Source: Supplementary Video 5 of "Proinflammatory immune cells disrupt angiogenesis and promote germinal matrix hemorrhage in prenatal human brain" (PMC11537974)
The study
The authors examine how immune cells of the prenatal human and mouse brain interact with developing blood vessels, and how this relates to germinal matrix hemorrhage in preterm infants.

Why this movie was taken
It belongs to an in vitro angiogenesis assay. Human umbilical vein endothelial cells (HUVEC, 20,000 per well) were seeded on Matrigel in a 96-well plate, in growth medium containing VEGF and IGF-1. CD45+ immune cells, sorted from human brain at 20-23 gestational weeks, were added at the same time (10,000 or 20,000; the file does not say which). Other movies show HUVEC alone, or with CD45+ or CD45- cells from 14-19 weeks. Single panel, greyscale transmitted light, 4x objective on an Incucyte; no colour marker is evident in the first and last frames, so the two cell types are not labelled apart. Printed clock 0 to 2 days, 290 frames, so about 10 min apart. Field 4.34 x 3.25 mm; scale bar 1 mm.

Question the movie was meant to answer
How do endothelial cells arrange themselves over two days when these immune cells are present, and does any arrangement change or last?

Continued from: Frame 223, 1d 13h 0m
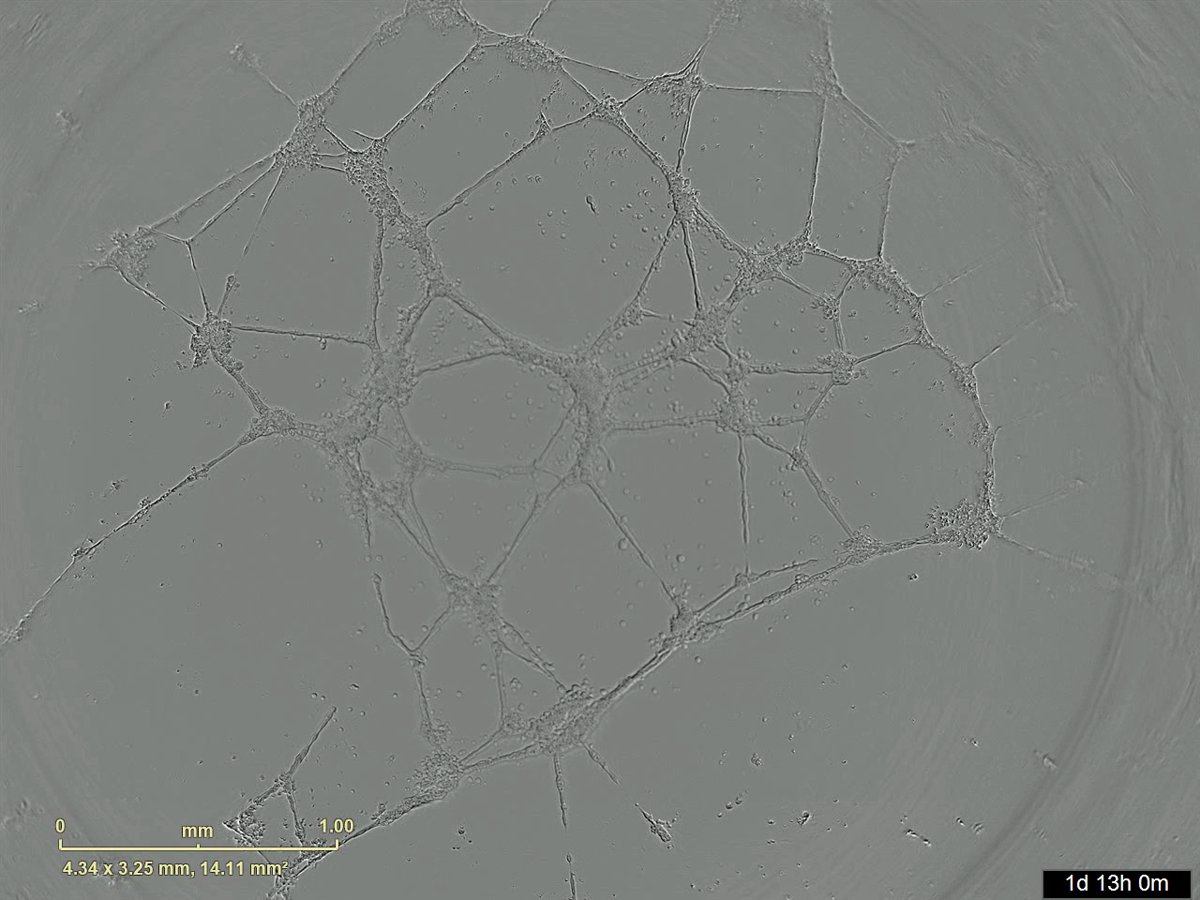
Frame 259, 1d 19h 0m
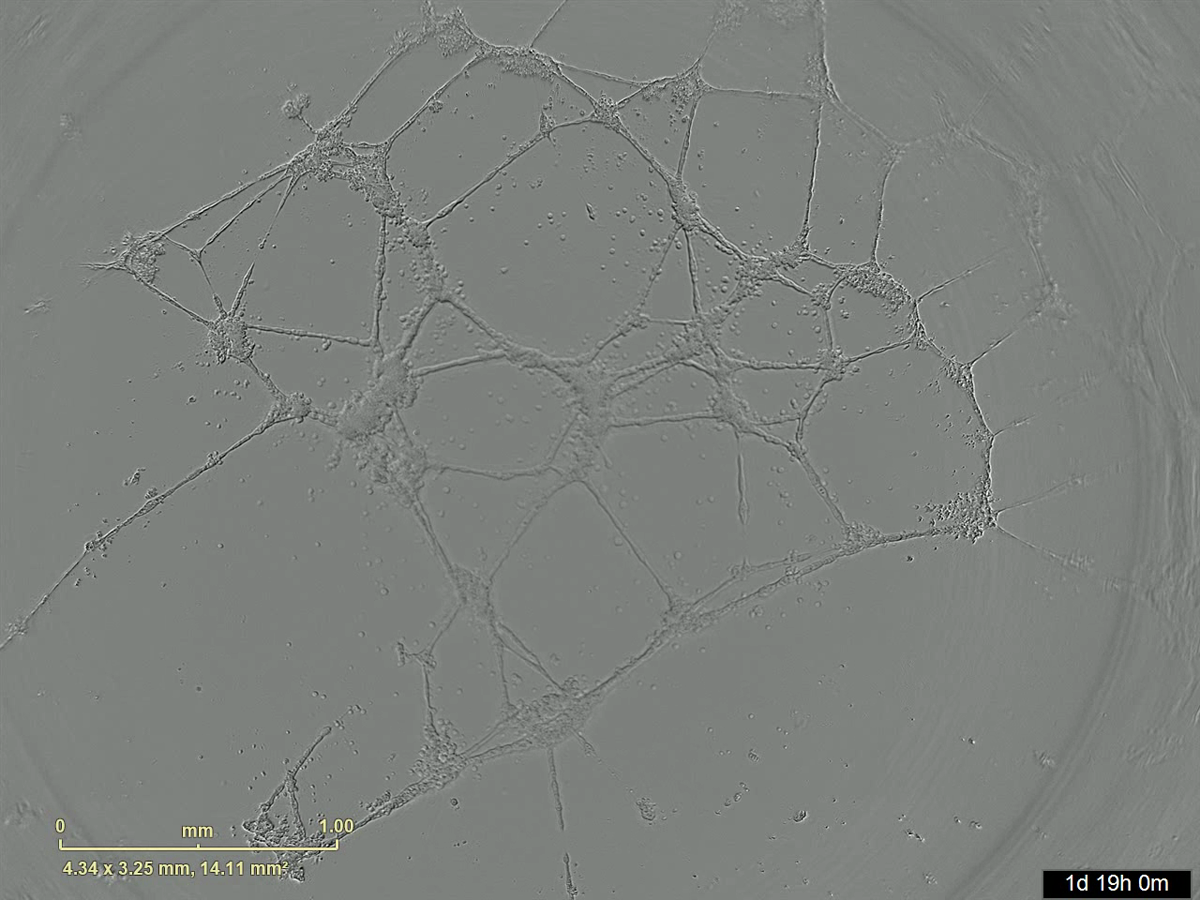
The endothelial network still spans the well at 43 hours, but its cells are losing weak links as well as condensing. At the lower left of the core, the strand below the central sheet, whose upper tip had stayed close to the clump above it, retracts by about 0.3 mm from 1d 14h and becomes a stump, so the gap widens and its mesh is fully open to the bare gel. Above it, paired strands fold into one cord and the sheet's lower end compacts, probably under the same actomyosin traction.

Below the right centre, the body of the hanging strand withdraws further upward, but at 1d 18h 30m, in sharp focus, a fine thread still joins it to the node beneath; the apparent gap at 1d 19h is defocus. One outward thread beneath the lower border has become beaded or parted, leaving a rounded clump behind. By contrast, an outlying clump at the upper left is reeled in steadily by roughly 0.25 mm toward its node, less than half of it by 1d 16h, so that tether held.

Most large meshes survive. Round bodies in the central meshes do not clearly increase over these six hours; immune cells, shed cells and dying cells remain indistinguishable.

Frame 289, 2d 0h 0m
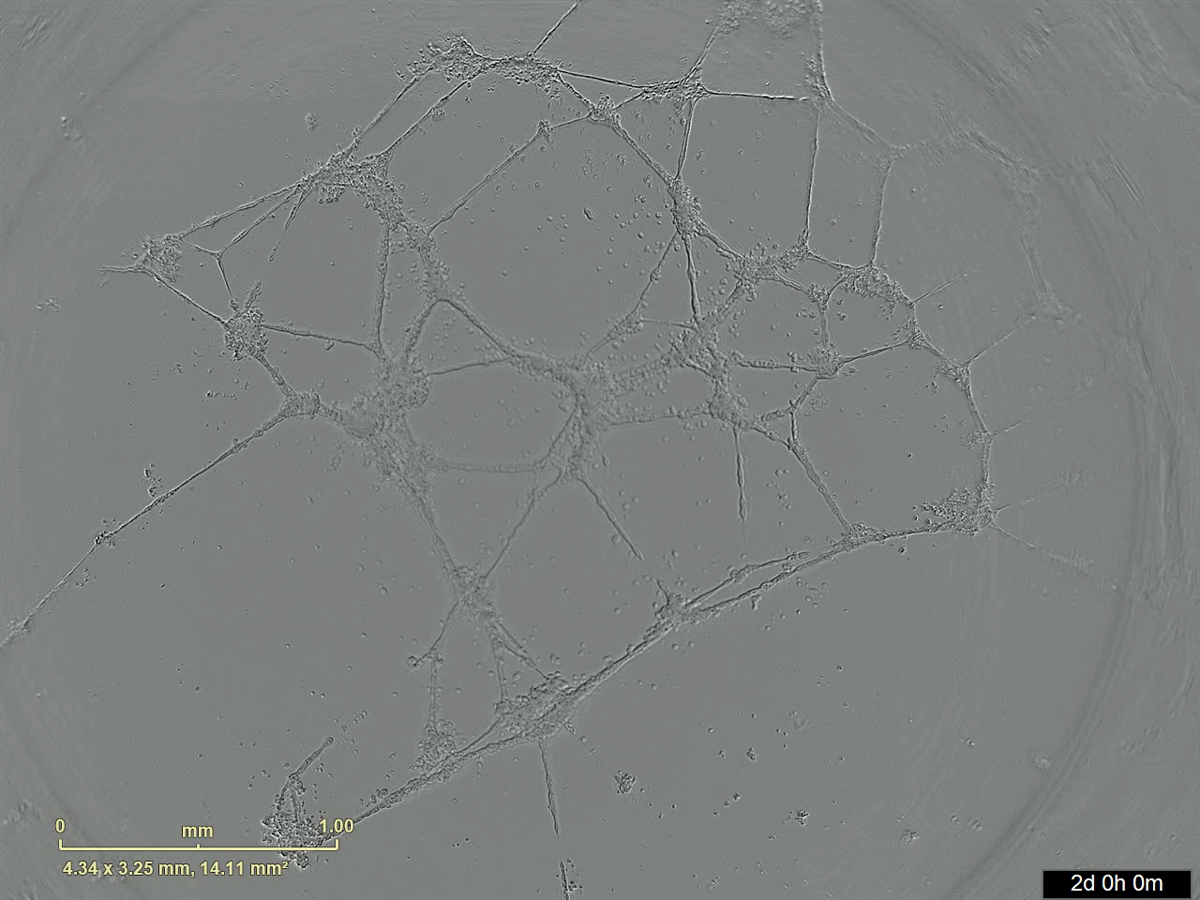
At 48 hours the endothelial cells still hold a connected network, smaller and simpler than on day one, as traction continues to draw its margins inward. The upper-left border moves about 0.1 mm toward the core, and small gaps beside its left node fill into one band. The outlying clump there reaches that node by about 1d 21h and most of it appears to merge, leaving a small remnant on the gel, so its tether did its work before disappearing. At the lower left, the two legs around a small mesh fold into a compact clump by about 1d 21h 30m, probably because actomyosin brings them within reach to form junctions.

Weak spans stretch thin rather than break cleanly: below the centre, a long strand to the lower border is drawn out near its lower end from about 1d 20h, leaving facing tips joined by a fine thread that is still visible at 48h. Tension is probably close to what its few remaining adhesions can bear. The hanging strand below the right centre is likewise reduced to a short body and, faintly, a thread.

Most large meshes outlast two days, but unlabelled cells cannot show whether immune cells slowed regression or drove it; HUVEC alone is needed.

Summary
Endothelial cells on basement membrane gel build a network by gripping the matrix, spreading and linking, then remodel it, probably by actomyosin traction opposed by junctions and gel anchorage. Round, separate cells at time zero had angular outlines and processes by 20 minutes, and by 1h 30m elongated cells enclosed small, often incomplete meshes. Connected cords spanned most of the seeded area by 4h 10m. From about 5h the network coarsened: thin links parted, meshes merged, and cells gathered into thicker cords and nodes. By 11h 20m the central framework was holding while the left margin contracted and two of its links failed. Small central loops closed from about 7h to 25h, some thin links refilled, and most large meshes remained. During day two the margins moved inward, paired strands folded together, and weak spans retracted or were drawn out to fine threads. At 48h a smaller, simpler network was still connected. These are cords; hollow tubes were not demonstrated, and immune cells were never identifiable.

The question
The movie answers the question partly. It shows clearly how the arrangement forms and changes: scattered cells (0h), primitive links (1h 30m), a coarse cord network (11h 20m), then a contracting one that still keeps most of its large meshes at 1d 1h and 2d 0h. The network therefore lasts two days in connected form, but not unchanged, with fewer loops and weaker spans by the end. That is longer than HUVEC networks on Matrigel are reported to last, since they become unstable after 24 h (PMC9600603).

It does not show what the CD45+ cells contribute. They are unlabelled, and this is one well without an identified control. Three other wells of the same assay lost more: one broke into masses of rounded cells between about 18 and 30h, one gathered into a central mass with a few rays, and one was left as two barely connected parts. Which of them is HUVEC alone is not marked, and seeding differs between wells. Persistence could reflect immune support, the growth factors or cell density; the losses could be immune-driven or ordinary regression. Replicate, identified wells of HUVEC alone are needed.

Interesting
1. Mesh fate appears to depend on size: many small loops zip shut while most large ones survive (7h to 1d 1h). Nearby walls may simply meet and form junctions, although many small loops also lie in crowded sheets. I am fairly sure of the pattern, less of the cause. Measure closure against initial mesh area and wall thickness, with myosin inhibition or VE-cadherin blockade.

2. Weak links thin to threads and can refill. The strand below a right-centre node was a thread at 8-9h, refilled and reached its partner node by 15h, then thinned again after about 1d 12h; a bridge near the top also opened and re-formed by 20h. The thread may be a retraction fibre or a strained gel tract that guides cells back. I am fairly sure of the sequence, not of the material. Stain threads for membrane, actin and laminin, and cut one by laser.

3. Round bodies in the central meshes become more numerous: in matched focus, a rough count rises from about 17 per square millimetre at 9h 30m to 40-50 after 1d 7h. They may be immune cells, shed endothelium or dying cells. One solitary cell could be followed: it hung by a thread from a cord from 4h, rounded up, and lost the thread by about 1d 10h, so some are probably endothelial cells left behind. Label CD45+ cells and endothelium separately, add a caspase reporter, and count at fixed focus.

